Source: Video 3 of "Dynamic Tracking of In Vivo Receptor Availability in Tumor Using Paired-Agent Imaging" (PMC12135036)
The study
The authors image two co-injected near-infrared agents in anaesthetised nude mice with human FaDu head and neck tumors at the base of the tongue, to estimate how much EGFR is available for binding. Skin over the tumor was removed.

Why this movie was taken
It is the positive control mouse, given 0.9 nmol ABY-029 plus 2.5 nmol IRDye 700DX, then excess unlabelled human EGF (an EGFR ligand) by tail vein at about 300 min. Top row, maps: left, ABY-029 (EGFR-targeted, 800 nm channel, green-yellow); middle, IRDye 700DX (untargeted, 700 nm, red-yellow); right, BPdeconv (unitless binding potential calculated from both agents, corrected using muscle; proportional to available receptor). White dashed outline: tumor region. Bottom row: matching tumor curves against time in minutes, fully drawn from the start; the solid grey line marks the current time, the dashed line the EGF injection. Images were taken every 2 min early, every 6 min until 300 min, then every 2 min. Pixels 84 µm in the original images.

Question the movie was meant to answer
How do the two signals and the binding potential in the tumor behave over time, before and after EGF is given?

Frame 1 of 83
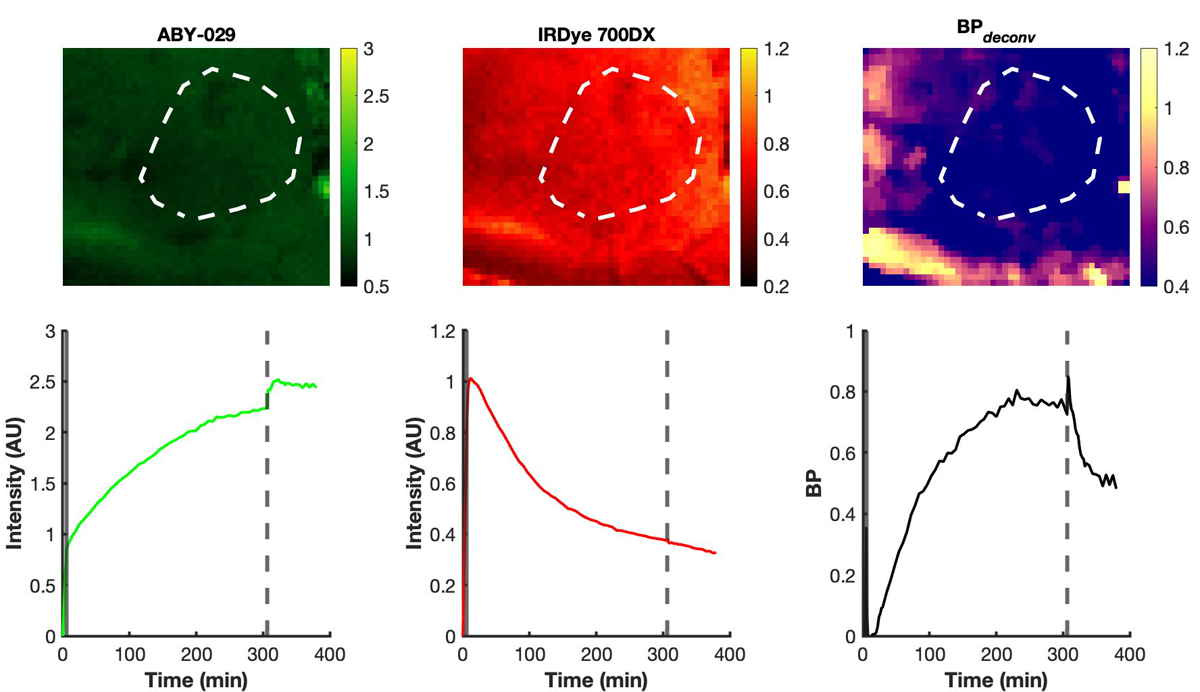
The tumor is a mass of human FaDu carcinoma cells, fed by mouse vessels and displaying EGFR on their surfaces. Two agents leak from its capillaries into the interstitium. ABY-029, a small anti-EGFR affibody carrying a near-infrared dye, can bind the receptor and stay, whereas IRDye 700DX has no target and should follow plasma levels back out. The untargeted agent therefore reports delivery and washout, and the excess retention of ABY-029 reports available receptor. EGF, given later, should compete for the same site: in head and neck cancer cells, excess EGF blocks binding of another anti-EGFR affibody (PMC6424230). It should also drive receptor internalisation, so it tests whether binding potential follows availability.

Now, a few minutes after injection, delivery dominates. IRDye 700DX is still entering tumor and surrounding tissue, at about two thirds of the peak on its curve, while ABY-029 is about 0.83 inside the outline and much the same around it, so the tumor shows no selective retention yet. Tumor binding potential sits mostly at the map's floor of 0.4, which hides any lower values. The high values outside the tumor, including a band where both agents are relatively bright, probably reflect unequal early delivery, perhaps through a vessel, rather than EGFR: the model cannot yet separate binding from perfusion and leakage.

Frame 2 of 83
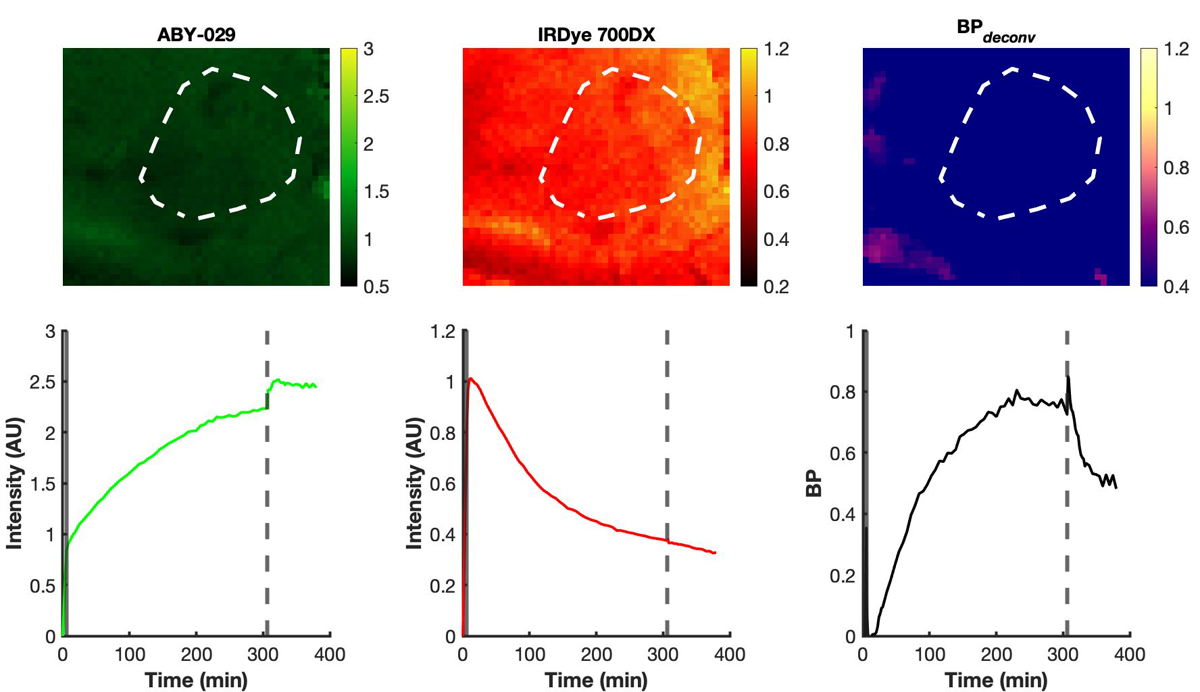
The tumor's interstitium is still filling with the untargeted agent. In about two minutes IRDye 700DX rises by roughly 0.12 throughout the tumor, from about 0.7 to 0.8. One flank, continuous with equally bright neighbouring tissue, is furthest ahead, so that side probably receives the agent sooner through better perfusion or leakier vessels.

ABY-029 barely changes in the tumor, and it dims slightly in the bright band outside while IRDye 700DX there increases. Agent held on receptor should not leave so quickly, so the band's ABY-029 was probably mostly in blood or loosely distributed.

Binding potential collapses toward the floor nearly everywhere, with the band falling from above 1.1 to about 0.6 at its brightest, and the tumor curve dropping from a brief peak near 0.35 toward zero. No competitor has been given, so a sudden loss of EGFR is implausible. This supports the delivery explanation: the two agents arrive and redistribute at different rates, and the near-zero tumor value does not mean that receptor is absent.

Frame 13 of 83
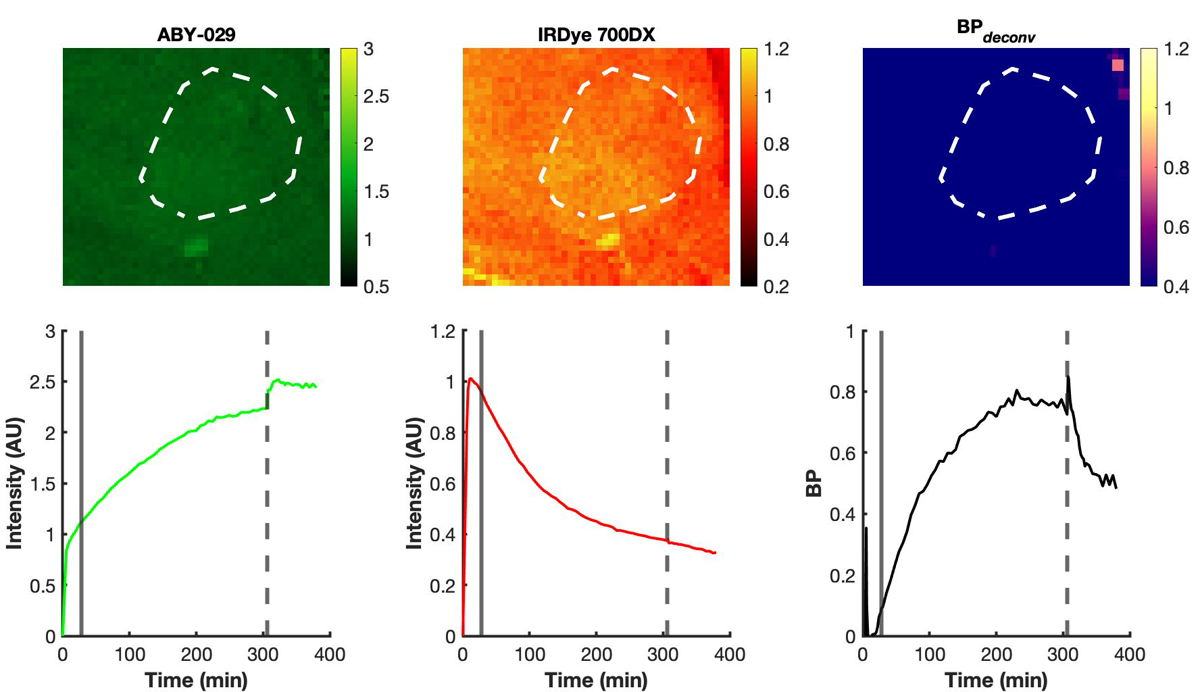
The tumor has passed from filling to sorting the two agents. IRDye 700DX peaks at about 10-12 min and by about 27 min is falling (roughly 0.95), as untargeted dye returns to the clearing plasma. ABY-029 keeps rising, to about 1.1, and binding potential has just left zero (about 0.1, still hidden below the map's floor). This divergence is the first sign of EGFR retention, although differing plasma clearance could contribute, and ABY-029 has gained only slightly more in the tumor than in neighbouring tissue.

Both agent maps become uniform at 1 at about 15 min, so each pixel is scaled to itself then: bright areas show timing relative to that moment, not absolute dye amount. The early-bright flank is now losing IRDye 700DX fastest within the tumor, consistent with rapid exchange with blood, while the opposite, lower part holds it longer. A strip at the far edge of the field flips between bright and dark from one image to the next, so its low value now is probably tissue shifting rather than washout.

A small spot just outside the tumor gains both agents. Pooling or slow drainage fits the untargeted gain; binding of ABY-029 to mouse EGFR could add to it.

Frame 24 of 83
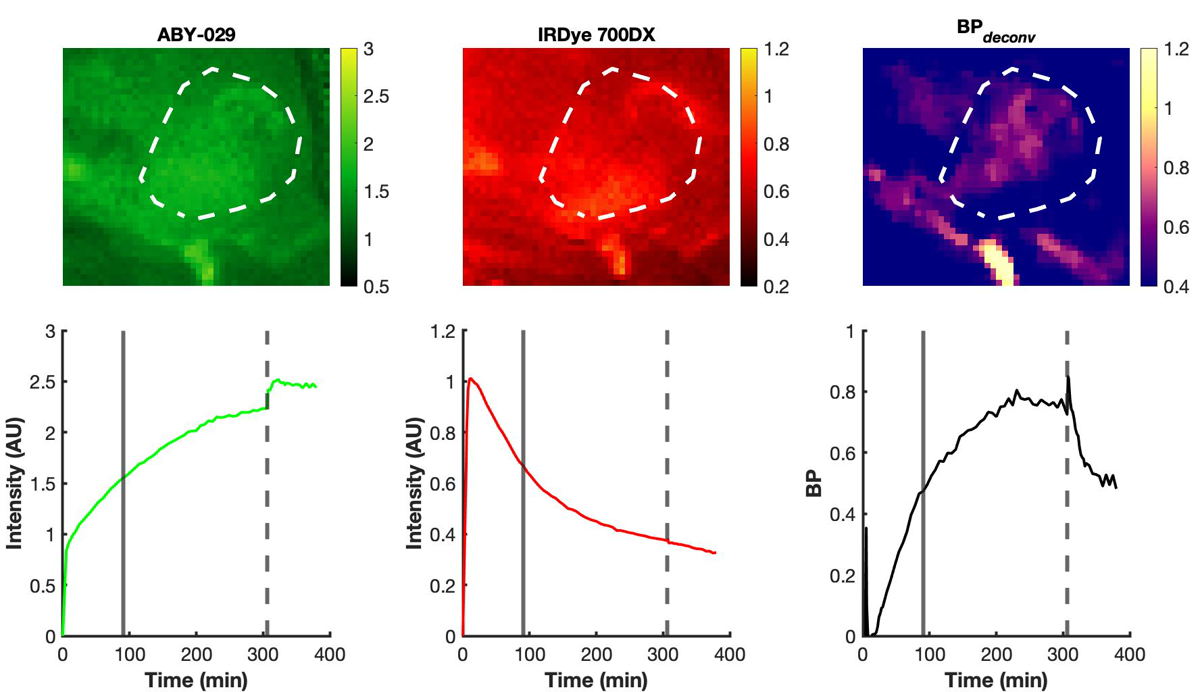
The tumor is now visibly holding ABY-029 while releasing the untargeted agent. By about 90 min IRDye 700DX has washed down to about 0.67, yet ABY-029 has climbed to about 1.55, and binding potential has risen almost steadily from 0.1 to nearly 0.5. Free affibody is probably still diffusing to EGFR on FaDu cells and being retained, so binding has not reached a plateau.

Binding potential crosses the map's floor patchily, first in the tumor's upper and central parts (now about 0.45-0.7), while the lower end and much of the margin stay below it. The lower end gains ABY-029 but also clears IRDye 700DX slowly, so the model assigns much of its retention to poor washout; fewer available receptors could contribute too.

The spot below the tumor has lengthened into a streak, with binding potential at the map's ceiling of 1.2. A duct or vessel retaining both agents fits, but binding to mouse EGFR cannot be excluded: a related anti-EGFR affibody was selected to bind human and mouse receptor with equal affinity (PMC6162391).

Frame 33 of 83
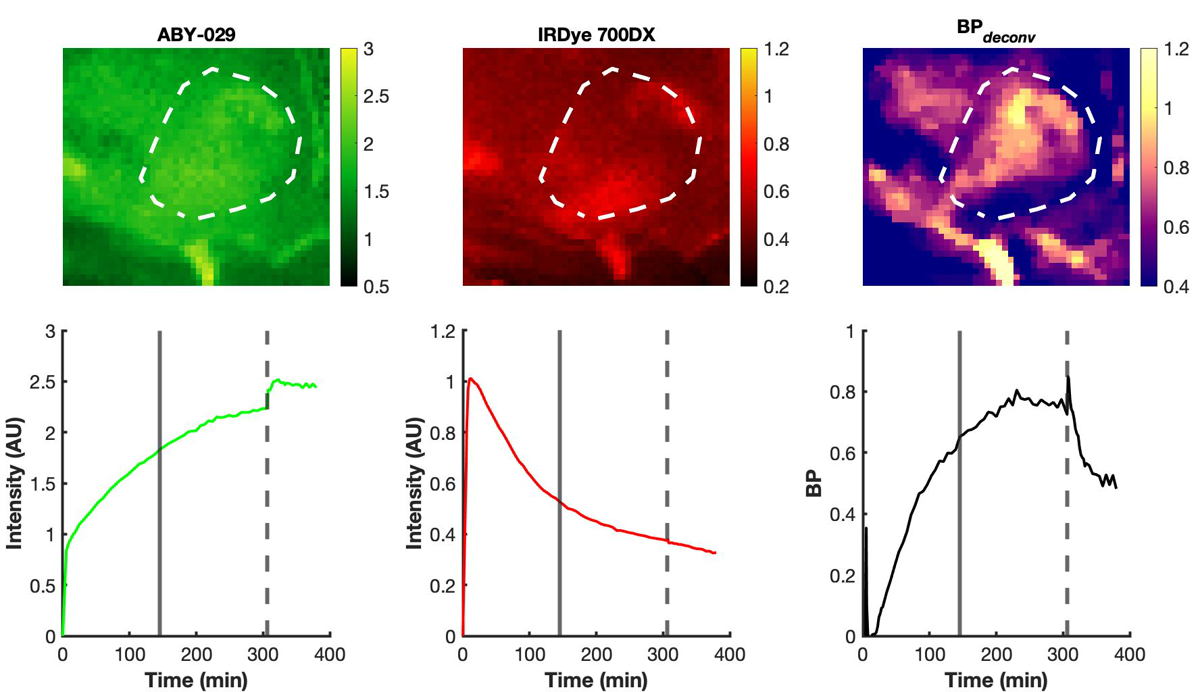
The tumor keeps loading ABY-029 onto its cells, but the process is slowing toward a balance. By about 145 min ABY-029 has reached about 1.8 and IRDye 700DX has fallen to about 0.53. Binding potential rises from nearly 0.5 to 0.65, at roughly half its earlier pace. Plasma is probably supplying less free affibody while bound agent exchanges with receptor. The model may also be converging as washout becomes better defined, so this climb need not mean that FaDu cells are displaying more EGFR.

The upper and central tumor now forms a continuous region of binding potential, mostly 0.6-0.9 and reaching about 1.1 in places. The lower end stays mostly near the floor despite comparable ABY-029, because it still holds IRDye 700DX; this strengthens the slow-washout reading without excluding fewer receptors.

Binding potential also rises in patches of tissue beside the tumor and along the streaks, so it is not tumor-exclusive. Mouse EGFR or uneven nonspecific retention could explain that; the EGF challenge may help separate them.

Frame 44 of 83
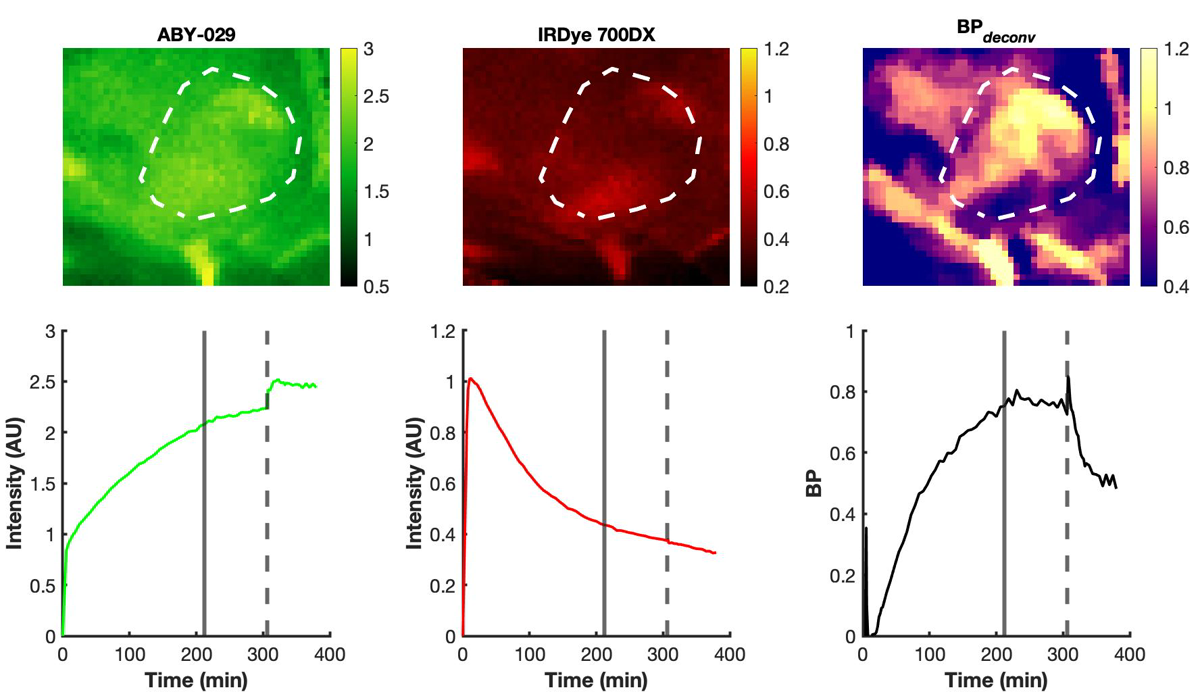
The tumor is nearing a steady exchange between free and EGFR-bound ABY-029. By about 212 min binding potential has risen from 0.65 to about 0.76, again more slowly than before, while IRDye 700DX drains to about 0.44. ABY-029 still accumulates, to about 2.1, so binding potential is levelling off sooner than the targeted signal. That fits a roughly constant pool of available receptor estimated with increasing stability, while affibody continues to be retained. Some retained agent may be carried into cells with EGFR, which these maps cannot distinguish from surface binding; in other head and neck cancer cells most of a similar affibody stays on the membrane for a day (PMC6424230).

The contrast within the tumor sharpens: the upper core reaches about 1.0-1.1, with a few spots near the map's ceiling, and the central tumor is near 0.9, whereas the lower end is only about 0.5 and still holds the most IRDye 700DX. Receptor density, drainage and tissue access could all contribute. Tissue beside the tumor also rises, to about 0.75, so elevated binding potential remains nonexclusive to cancer cells. No EGF has been given yet; this near-plateau provides the baseline for the challenge.

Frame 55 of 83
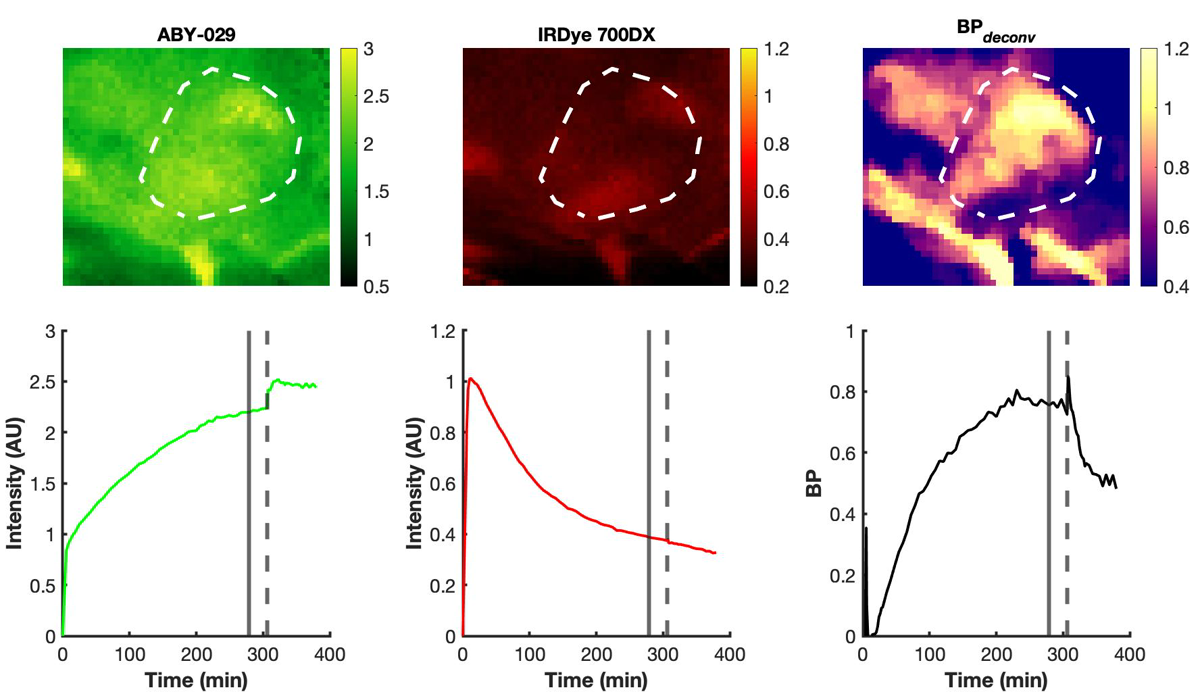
The tumor has reached a working steady state, in which its estimated pool of available EGFR stays nearly constant although neither agent has stopped moving. From about 212 to 278 min ABY-029 creeps up from 2.1 to 2.2 and IRDye 700DX drains from 0.44 to 0.39, yet binding potential touches 0.80 near 230 min and settles around 0.76. Their ratio therefore keeps rising while binding potential does not. The muscle-corrected model probably assigns the late drift to differing clearance or nonspecific retention; slow internalisation with receptor replacement could also fit.

The upper core remains high, around 1-1.1, and the central tumor near 0.9, whereas the lower end, still holding the most IRDye 700DX, stays near 0.5, so the regional contrast is stable.

Outside the tumor, a strip at the far edge swings several times between high binding potential and the floor before any EGF, and its ABY-029 swings with it. Receptor could not appear and vanish that fast across one strip; a tissue margin shifting under the camera is more likely. Other neighbouring patches persist.

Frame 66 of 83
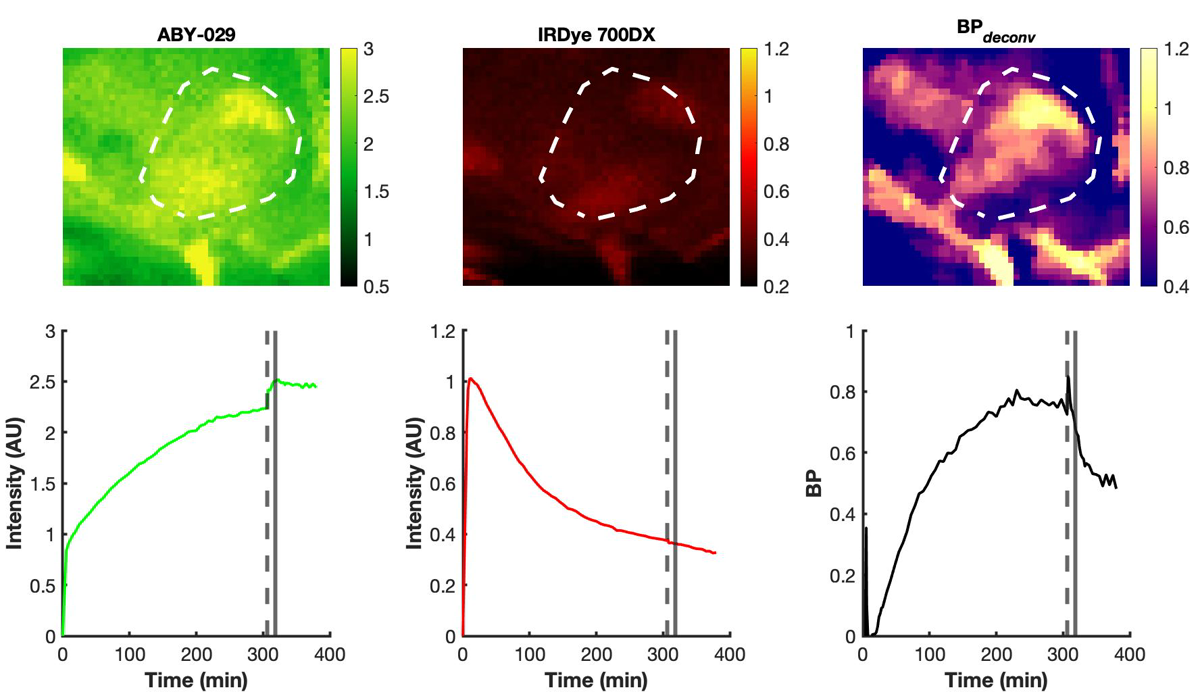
EGF has now challenged the tumor, and its estimated available EGFR is falling even though it holds more ABY-029. At injection (near 306 min) ABY-029 jumps within about two minutes from 2.23 to 2.4 in the tumor and by a similar fraction around it, then reaches about 2.5 by 318 min, while IRDye 700DX keeps draining to about 0.36. In the study's vehicle mouse ABY-029 shows no such step, and a general rise in blood flow or leakiness should have affected both agents. EGF has therefore probably displaced affibody from EGFR-rich organs such as liver, which acts as a releasing depot for related affibodies (PMC6162391), sending a second pulse through plasma.

Binding potential first spikes from about 0.73 to 0.85, including outside the tumor, then drops to about 0.68. The spike probably reflects the pulse upsetting the model rather than new receptor. In the fall, the tumor gains only about 11% ABY-029 while the weakly binding tissue nearby gains about 20%, so the model finds less of the tumor's signal explained by binding. EGF occupying EGFR and driving its internalisation would do this, with displaced affibody lingering locally.

Binding potential is down to about 0.77 in the central tumor and 0.93 in the upper core. Tissue beside the tumor has spiked and fallen too, which fits mouse EGFR but could come from the muscle correction.

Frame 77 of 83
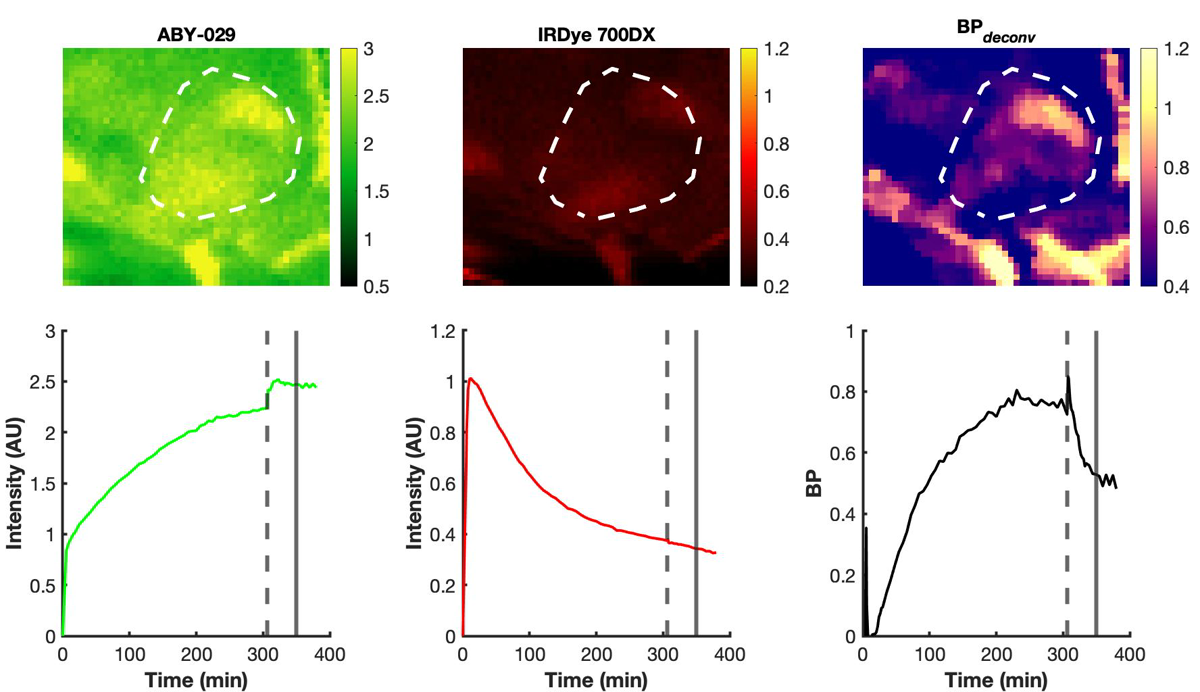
The tumor's estimated available EGFR has fallen by about 30% from its pre-EGF plateau, and the response is slowing. Binding potential drops quickly from 0.68 to about 0.56 within roughly 15 min, then eases to about 0.53 by 350 min. EGF occupancy followed by receptor internalisation fits this timing, although the maps show neither directly. ABY-029 stays near 2.5 while IRDye 700DX drains to about 0.34, so total affibody signal alone would miss the change. The central tumor does begin to lose ABY-029 slightly (about 2.57 to 2.49) while weakly binding tissue outside keeps gaining, as expected if affibody is leaving receptor that EGF now occupies. Most of what is displaced probably lingers in the interstitium, and some may be inside cells.

The central tumor falls to about 0.55. The upper core falls too, to about 0.8-0.9 at its brightest, a smaller fraction of its starting value. It could have more receptor, poorer EGF access or more internalised affibody.

Tissue beside the upper tumor also fades, to about 0.5, and slowly loses ABY-029 as the central tumor does, which favours mouse EGFR there, although the muscle correction may contribute. The streaks differ: the one along the lower left fades, the one directly below stays at the ceiling, and the one at lower right brightens and broadens. The last two favour EGF-insensitive retention, such as a duct or vessel.

